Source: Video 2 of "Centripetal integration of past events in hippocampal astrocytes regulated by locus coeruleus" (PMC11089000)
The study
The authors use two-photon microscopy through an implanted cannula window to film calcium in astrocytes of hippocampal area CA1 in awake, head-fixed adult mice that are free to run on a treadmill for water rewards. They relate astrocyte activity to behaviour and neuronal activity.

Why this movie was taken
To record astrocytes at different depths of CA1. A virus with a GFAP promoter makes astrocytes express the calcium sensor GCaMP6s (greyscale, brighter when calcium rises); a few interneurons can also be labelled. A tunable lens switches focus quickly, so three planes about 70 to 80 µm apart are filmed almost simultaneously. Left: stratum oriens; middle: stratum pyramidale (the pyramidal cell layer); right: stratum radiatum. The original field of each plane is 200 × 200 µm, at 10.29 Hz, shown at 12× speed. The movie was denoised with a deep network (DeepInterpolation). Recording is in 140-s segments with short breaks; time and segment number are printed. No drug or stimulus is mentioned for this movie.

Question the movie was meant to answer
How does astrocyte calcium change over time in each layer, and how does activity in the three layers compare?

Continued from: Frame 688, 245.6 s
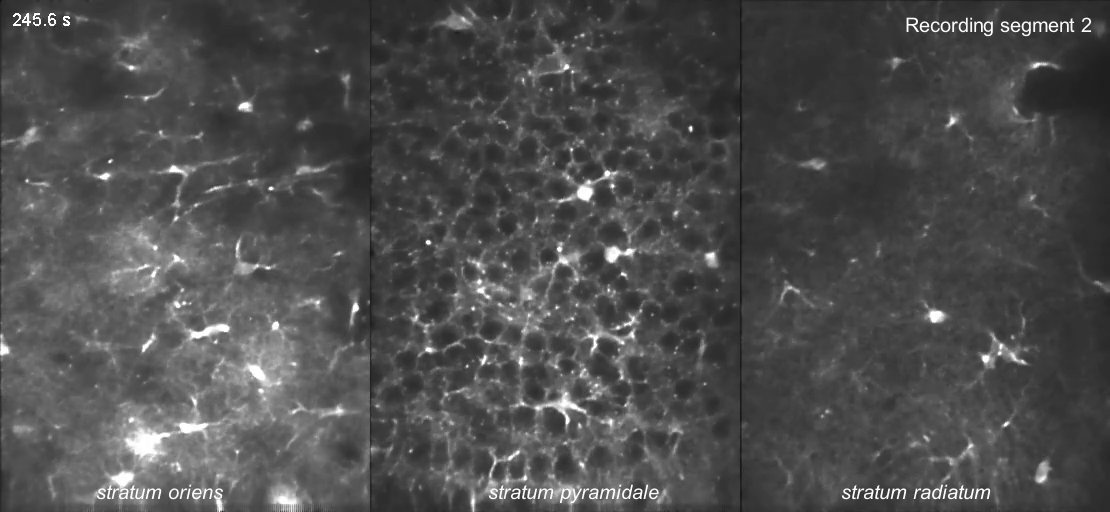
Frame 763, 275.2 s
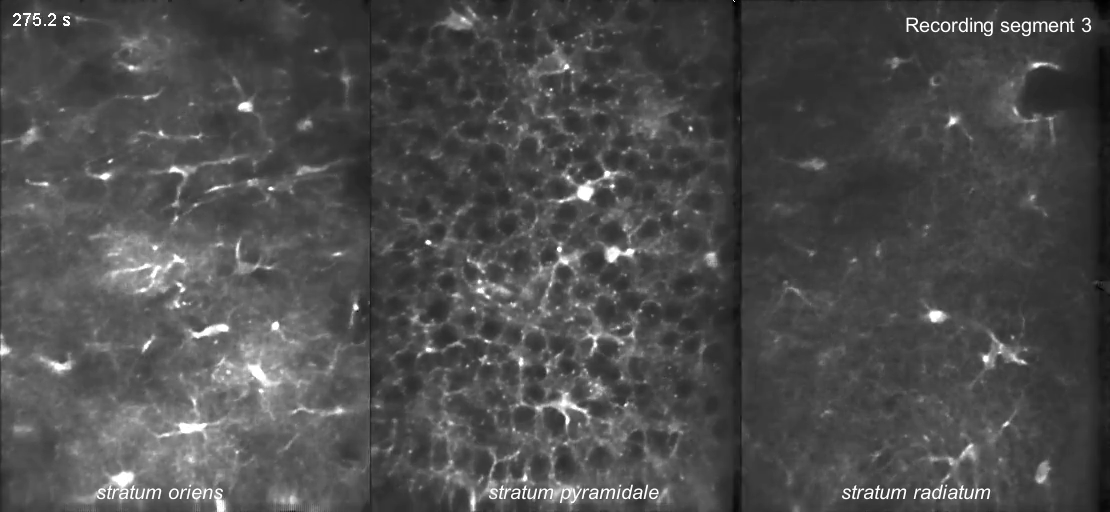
The oriens astrocytes end one local calcium burst and start others elsewhere, still without a strong shared rise. The fuzzy burst on the lower-oriens process shrinks toward its centre by 250.4 s and is nearly gone by 255.2 s, while its parent branch and soma remain. Local store uptake and export, with diffusion into the larger branch, could clear a small volume that fast.

Meanwhile the mid-oriens astrocyte sharpens its branches from 250.4 s and keeps its leaflets bright, so the loss of contrast I described has reversed. A compact process or soma at the layer's margin lights from 260 s and stays lit, and bright puncta gather beside the haloed astrocyte by 270.4 s, possibly microdomain events at fine processes near active synapses.

All three layers brighten slightly near 264 s, but otherwise the pyramidal mesh and radiatum change little, so most of this activity belongs to single oriens cells. The printed label moves to the next segment at 274.4 s, yet through 275.2 s every cell keeps its place and its activity, so the recording still looks continuous here.

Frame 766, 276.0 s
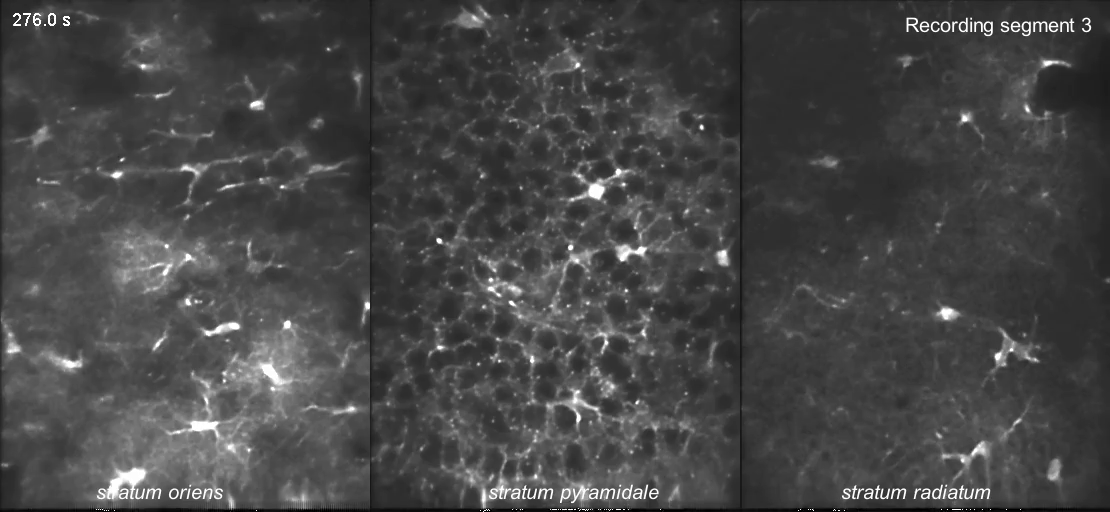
The astrocytes show no calcium event that can be timed here, because the recording itself jumps. Within one 0.8-s step all three layers move sideways together by roughly 6 µm and the mean signal falls in every layer at once, by about 12% in oriens and 6 to 8% in the other two. The join between segments therefore probably lies here, just after the printed label changed. While unrecorded, the cells seem to have lost the modest calcium elevation they had held since about 210 s, though a change in focal depth could also lower the signal.

Several apparent gains and losses fit a new depth. In lower oriens, the astrocyte with the bright soma shows a longer ascending branch and more fine processes, while the mid-oriens astrocyte loses thickness from its branches. The pyramidal mesh looks thinner, a longer radiatum process appears, and the vessel rim changes.

Astrocyte calcium and GCaMP6s rarely change this fast across so many cells. The haloed and mid-oriens territories dim but stay brighter than their neighbours, so their signal probably extends through the thickness of each domain, from calcium, sensor expression or both.

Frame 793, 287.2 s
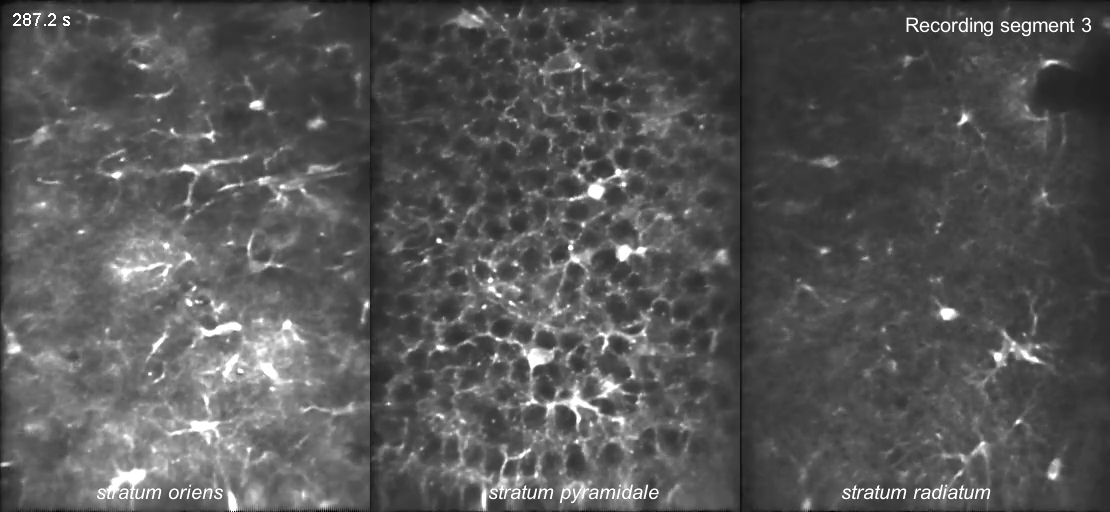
The astrocytes enter a fourth shared calcium rise, and this time stratum pyramidale takes a strong part early. One soma there becomes visible by 278.4 s and keeps growing brighter to about 286 s. An astrocyte below it fills its branches, reaching half its gain by about 282 s, before the oriens branches start, and the mesh around the pyramidal cell bodies thickens, mostly in the lower half of the layer. In oriens, the mid-field astrocyte brightens along its main branch from about 281.6 s, most strongly at the outer end by 284 s, while leaflets there and around the haloed astrocyte gain signal and begin to bridge territories. Radiatum neuropil rises over the same seconds, faintly, and the branches of one astrocyte join by 287.2 s, about when the thick oriens branches also begin.

The gradual build-up over many cells suggests common input, probably neuromodulatory, amplified by store release. Focus also drifts: puncta vanish, one left-hand oriens process fades and the vessel rim thins. Such shifts have accompanied earlier rises, so the mouse may be moving, as running would both displace the brain and release noradrenaline; behaviour is not shown.

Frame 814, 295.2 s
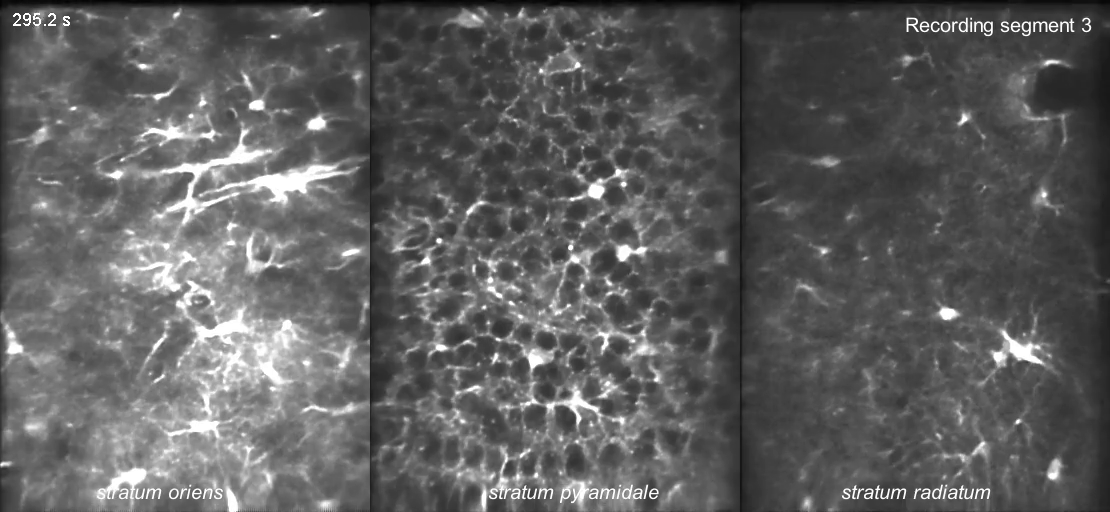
The fourth shared rise peaks near 295 s in all three layers, most strongly in the upper oriens astrocytes. In oriens, the forked thick process and the neighbouring paired branches brighten step by step from 288.8 s. By about 293 s the pair merges into a broad, very bright body with short side branches, and a smaller astrocyte above fills its arms by 294.4 s. The looped process strengthens too, and fine branches spread through the mid-oriens haze. The forked process and the body also filled in the third rise, so certain cells probably respond repeatedly, through higher receptor density or readier store release. The body with side branches suggests an astrocyte's central region.

In the pyramidal layer, activity moves within the layer: the lower astrocyte that led is past its best, while a group of processes at one side of the field strengthens until 295 s, so the mesh as a whole is still at its peak. The lower soma dims and brightens again around 293 to 295 s. One radiatum astrocyte fills its soma and thick branches, with a smaller gain in the neuropil around it. Focus drift, seen at the vessel rim, may contribute to the soma's flicker, but less to the steady oriens build-up.

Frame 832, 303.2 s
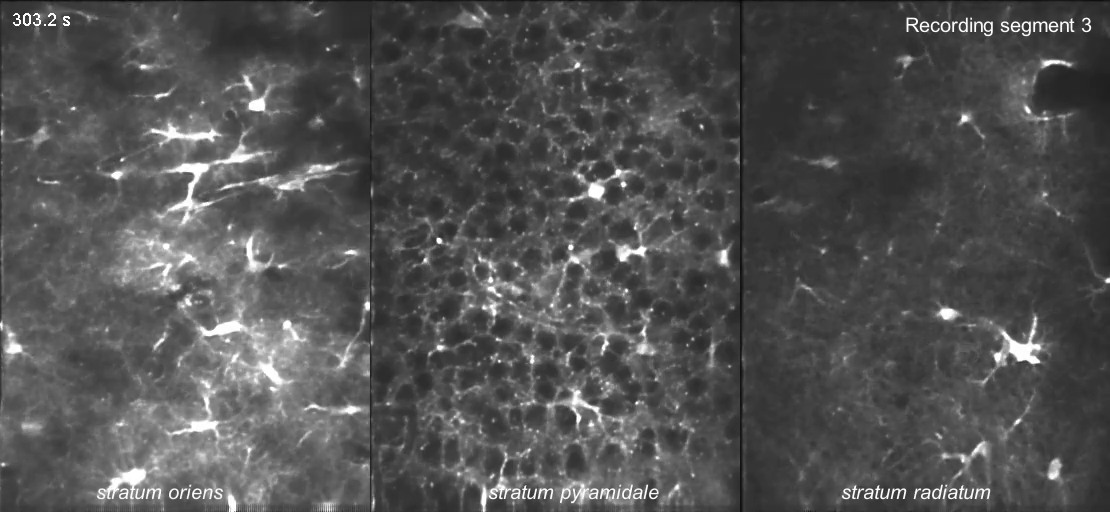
The fourth shared rise ends in oriens and stratum pyramidale, while one radiatum astrocyte remains strongly active. In oriens, the broad body holds near its peak until about 299 s. It then loses signal quickly, resolving into thin strands with a darker interior by 303.2 s, while the forked process thins more slowly. That re-emerging strand pattern makes my reading of the body as an astrocyte's central region less secure; it may be a bundle of processes. Leaflets around them darken, but those of the mid-oriens territory stay bright, so calcium clearance again differs between domains, probably through SERCA reuptake and membrane export.

The pyramidal mesh fades, and the lower soma is almost gone by 301.6 s. The radiatum astrocyte keeps a full soma and shows longer arms from about 298 s, perhaps sustained by its own store release. The vessel rim and large pyramidal-layer cell change around then too, so focus may explain some of those arms and the lost soma.

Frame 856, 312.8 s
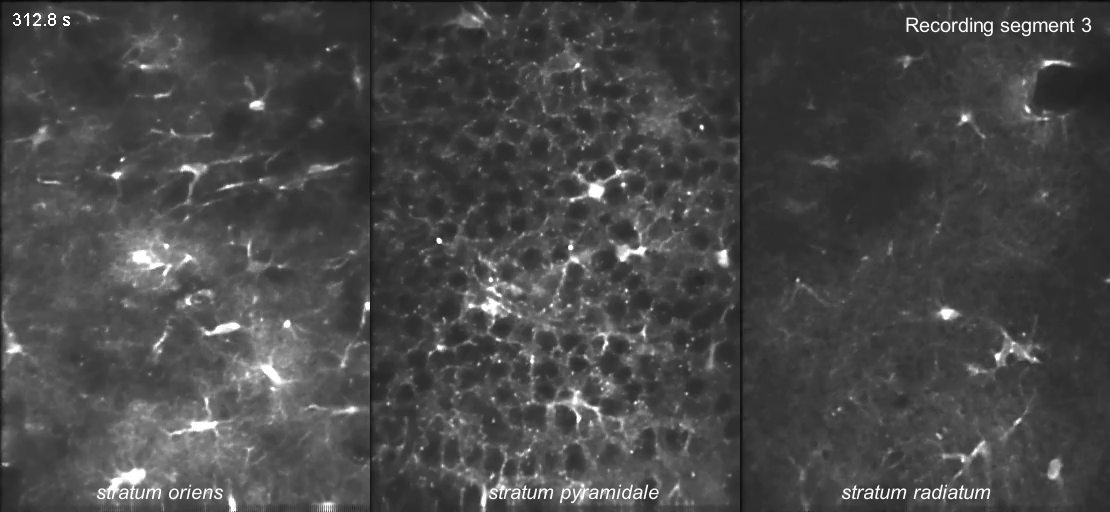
The oriens astrocytes finish the fourth shared rise, while one territory starts its own local calcium burst. The forked process and paired strands thin steadily and the leaflets around them darken, as expected when stores refill and export outpaces release. In the mid-oriens territory, whose leaflets had stayed lit, a compact bright spot emerges by 306.4 s beside existing branches, grows to about 309.6 s and stays strong at 312.8 s inside a fine halo. Because it builds over seconds while neighbours fall, it is probably IP3-driven store release or local synaptic input, outlasting the common drive. A small tuft of processes at the layer's upper edge also becomes distinct by 312.8 s.

The radiatum astrocyte now declines too, its soma and arms shrinking to thin outlines, so its activity was delayed relative to oriens but not lasting. The pyramidal mesh dims slightly, although one cluster of processes brightens from about 306.4 s. Vessel-rim changes suggest some focus shift, which could sharpen or remove fine branches.

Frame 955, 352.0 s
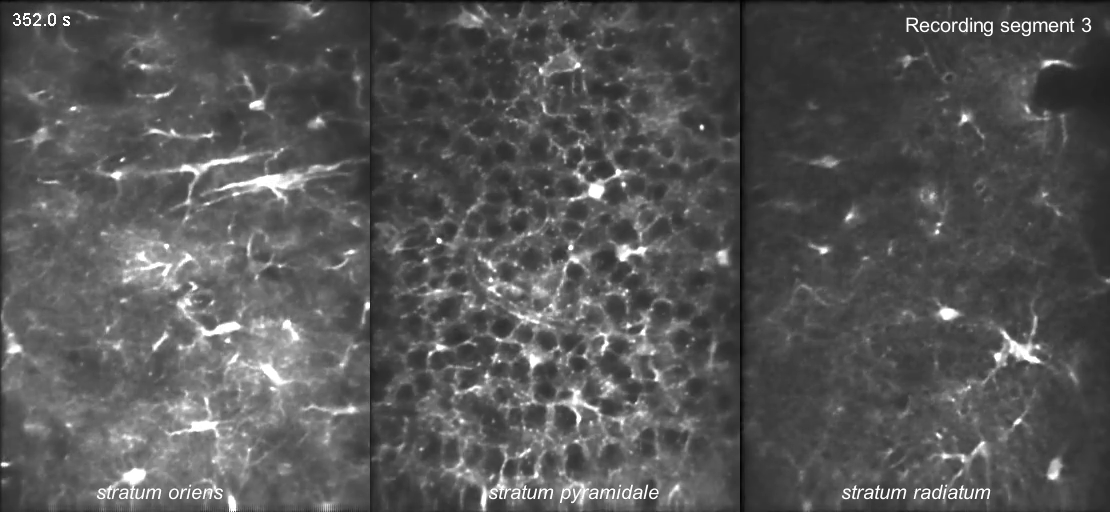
The astrocytes spend about 30 s in local activity, then enter a fifth shared calcium rise. The mid-oriens burst fires twice: it shrinks by about 321 s, flares again to a higher peak near 332 s while the layers are still quiet, and is reduced to a smaller spot among the branches by 352.0 s. Below it, a patch of leaflets smaller than one astrocyte domain lights from about 327 s, peaks near 338 s and dims by 345.6 s. In radiatum, a ring-like tuft appears at about 336 s, is brightest near 349 s and is fading by 352.0 s. These separate timings suggest local synaptic input or spontaneous store release.

The pyramidal mesh and oriens leaflets gain slightly by 345.6 s. By 352.0 s the forked process and the same broad oriens body are very bright, the mesh has thickened, and the radiatum astrocyte has filled its soma and arms. Radiatum keeps step with the other layers, reaching half its rise within about 2 s of them, which fits strong common input, probably neuromodulatory. The body's return with tapering branches again favours an astrocyte's central region. The vessel rim changes too, so some new radiatum spots may reflect focus.

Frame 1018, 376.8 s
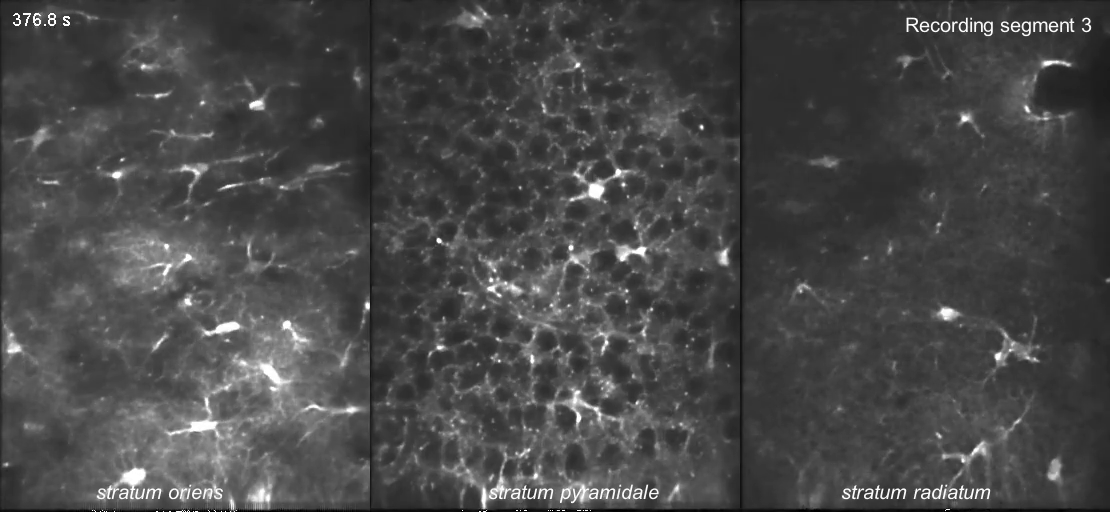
The fifth shared calcium rise peaks by about 356 s, and the astrocytes then recover at different rates. In oriens, the broad body is still full at 356 s but is reduced to thin strands by 360.8 s, while the neighbouring forked process thins over about 15 s. A branching node on that process's upper arm stands out at 360.8 to 364.8 s, then fades. Upper oriens leaflets darken steadily, whereas the mid-oriens and haloed territories dim less, so each domain again seems to set its own balance of store release and clearance.

The pyramidal mesh fades more gradually, and the radiatum astrocyte shrinks from a full soma to thin arms by about 369 s, without the delay seen in the fourth rise. Meanwhile, processes at the lower edge of oriens flare at about 365 to 369 s and then weaken, probably a local event.

Radiatum spots and the lower pyramidal-layer soma vanish as the broad body collapses, so a focus shift probably exaggerates that fast loss. The later, fuller vessel rim may also be focal.

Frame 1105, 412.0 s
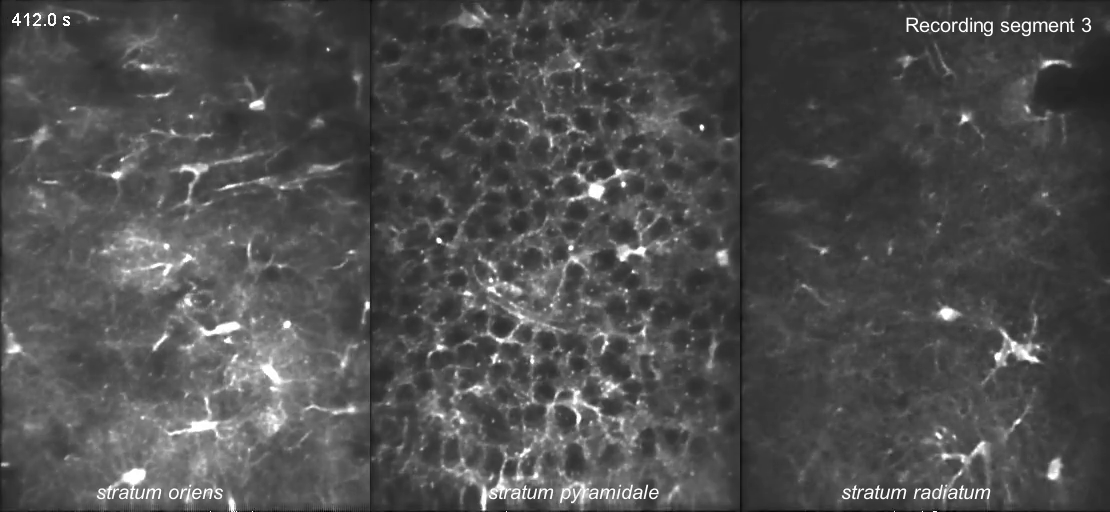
The astrocytes spend about 20 s in local activity, then enter what may be a sixth, weak shared calcium rise. In lower oriens, a small process lights at 383.2 s and is gone by 388.8 s. A tuft of fine processes between two bright-bodied cells appears by 394.4 s and stays lit to 412.0 s, suggesting sustained store release or synaptic input within part of one territory. The spot beside the loop flares at 406.4 s, then weakens.

The pyramidal mesh strengthens gradually from about 395 to 400 s and this time gains relatively more than oriens. It forms continuous outlines around many pyramidal cell bodies, with a long curved process among them, and crests near 409 s, dimming slightly by 412.0 s. Oriens follows to a small maximum at about 412 s: the forked process and its paired strands fill modestly and mid-oriens leaflets brighten. One radiatum astrocyte gains a fuller centre and arms. Weak common input, probably neuromodulatory, could recruit these cells. The radiatum vessel rim and some puncta also change by 412.0 s, so focus probably adds to the last step, but less to the earlier build-up in the mesh.

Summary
Astrocytes tile all three layers of CA1. Calcium can rise in single branches or across many cells, probably by IP3-driven store release triggered by transmitters such as noradrenaline. Clearance pumps then restore rest. In this movie, activity alternated between shared rises lasting tens of seconds and local activity. The first shared rise began near 9 s in fine processes, peaked around 25 s in every layer and was fading by 42.4 s. Others peaked near 109 s (with a second swell at 121 to 125 s), 173 s, 295 s and 354 s, and a weak sixth crested near 410 s. Most recruited leaflets and branches, with only some somata filling. Recovery differed between territories: mid-oriens and haloed domains often stayed lit while neighbours darkened (193.6 s). Between rises, activity stayed local: bursts on small parts of oriens cells (peaks near 202, 237, 241, 310 and 332 s) and a larger pyramidal-layer patch at 214 s. Breaks between segments and recurrent focus shifts limit comparisons of individual branches.

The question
The movie answers this largely. Calcium fluctuates repeatedly in every layer, and the larger rises are shared: in the five main ones the layers reach half their rise within about 2 s of each other and peak within about 2 s. Size differs more than timing. Oriens changes most, by about 70% of its mean signal in the first rise against about 30% in the other two. Stratum pyramidale responds as a strengthening mesh around pyramidal cell bodies and sometimes starts slightly early or gains relatively most, as near 284 s and 409 s. Radiatum is dim, so it looks weak, but it joins on time; only its branches follow later, as they do in oriens. Unequal sensor expression, blurred background light, focus drift and unknown display scaling prevent firm ranking of the layers. Behaviour is not shown, so the cause stays untested.

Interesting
First, leaflets led thick branches by about 2 to 4 s in oriens and radiatum in the rises near 25, 173, 295 and 354 s, with less delay in the pyramidal mesh. The forked oriens process and its neighbouring broad body filled in these four rises but barely in the weaker one near 109 s, as if large branches needed a stronger or longer drive. Cortical astrocytes also rise first in distal processes during running (PMC10278990). Confidence is moderate, because GCaMP6s is nonlinear and focus shifted. Graded noradrenaline application with volumetric imaging would test this.

Second, a mid-oriens burst grew from about 306 s while neighbours recovered, and flared again near 332 s. Local synapses or store release may act independently of common input; separate local fluctuations and noradrenaline-linked global rises are recognised in astrocytes (PMC8215280). I am fairly sure the burst is local, but unsure of its cause. Imaging glutamate alongside, and astrocytes lacking IP3R2, would help.

Third, focus or tissue shifts accompanied several rises, and two pyramidal-layer cell bodies flickered together every 10 to 20 s. Movement could explain both, by shifting focus or driving labelled interneurons, while raising noradrenaline. Confidence is low, since shifts also create false signals. Synchronised treadmill recording, motion correction and adrenergic blockade would separate these.

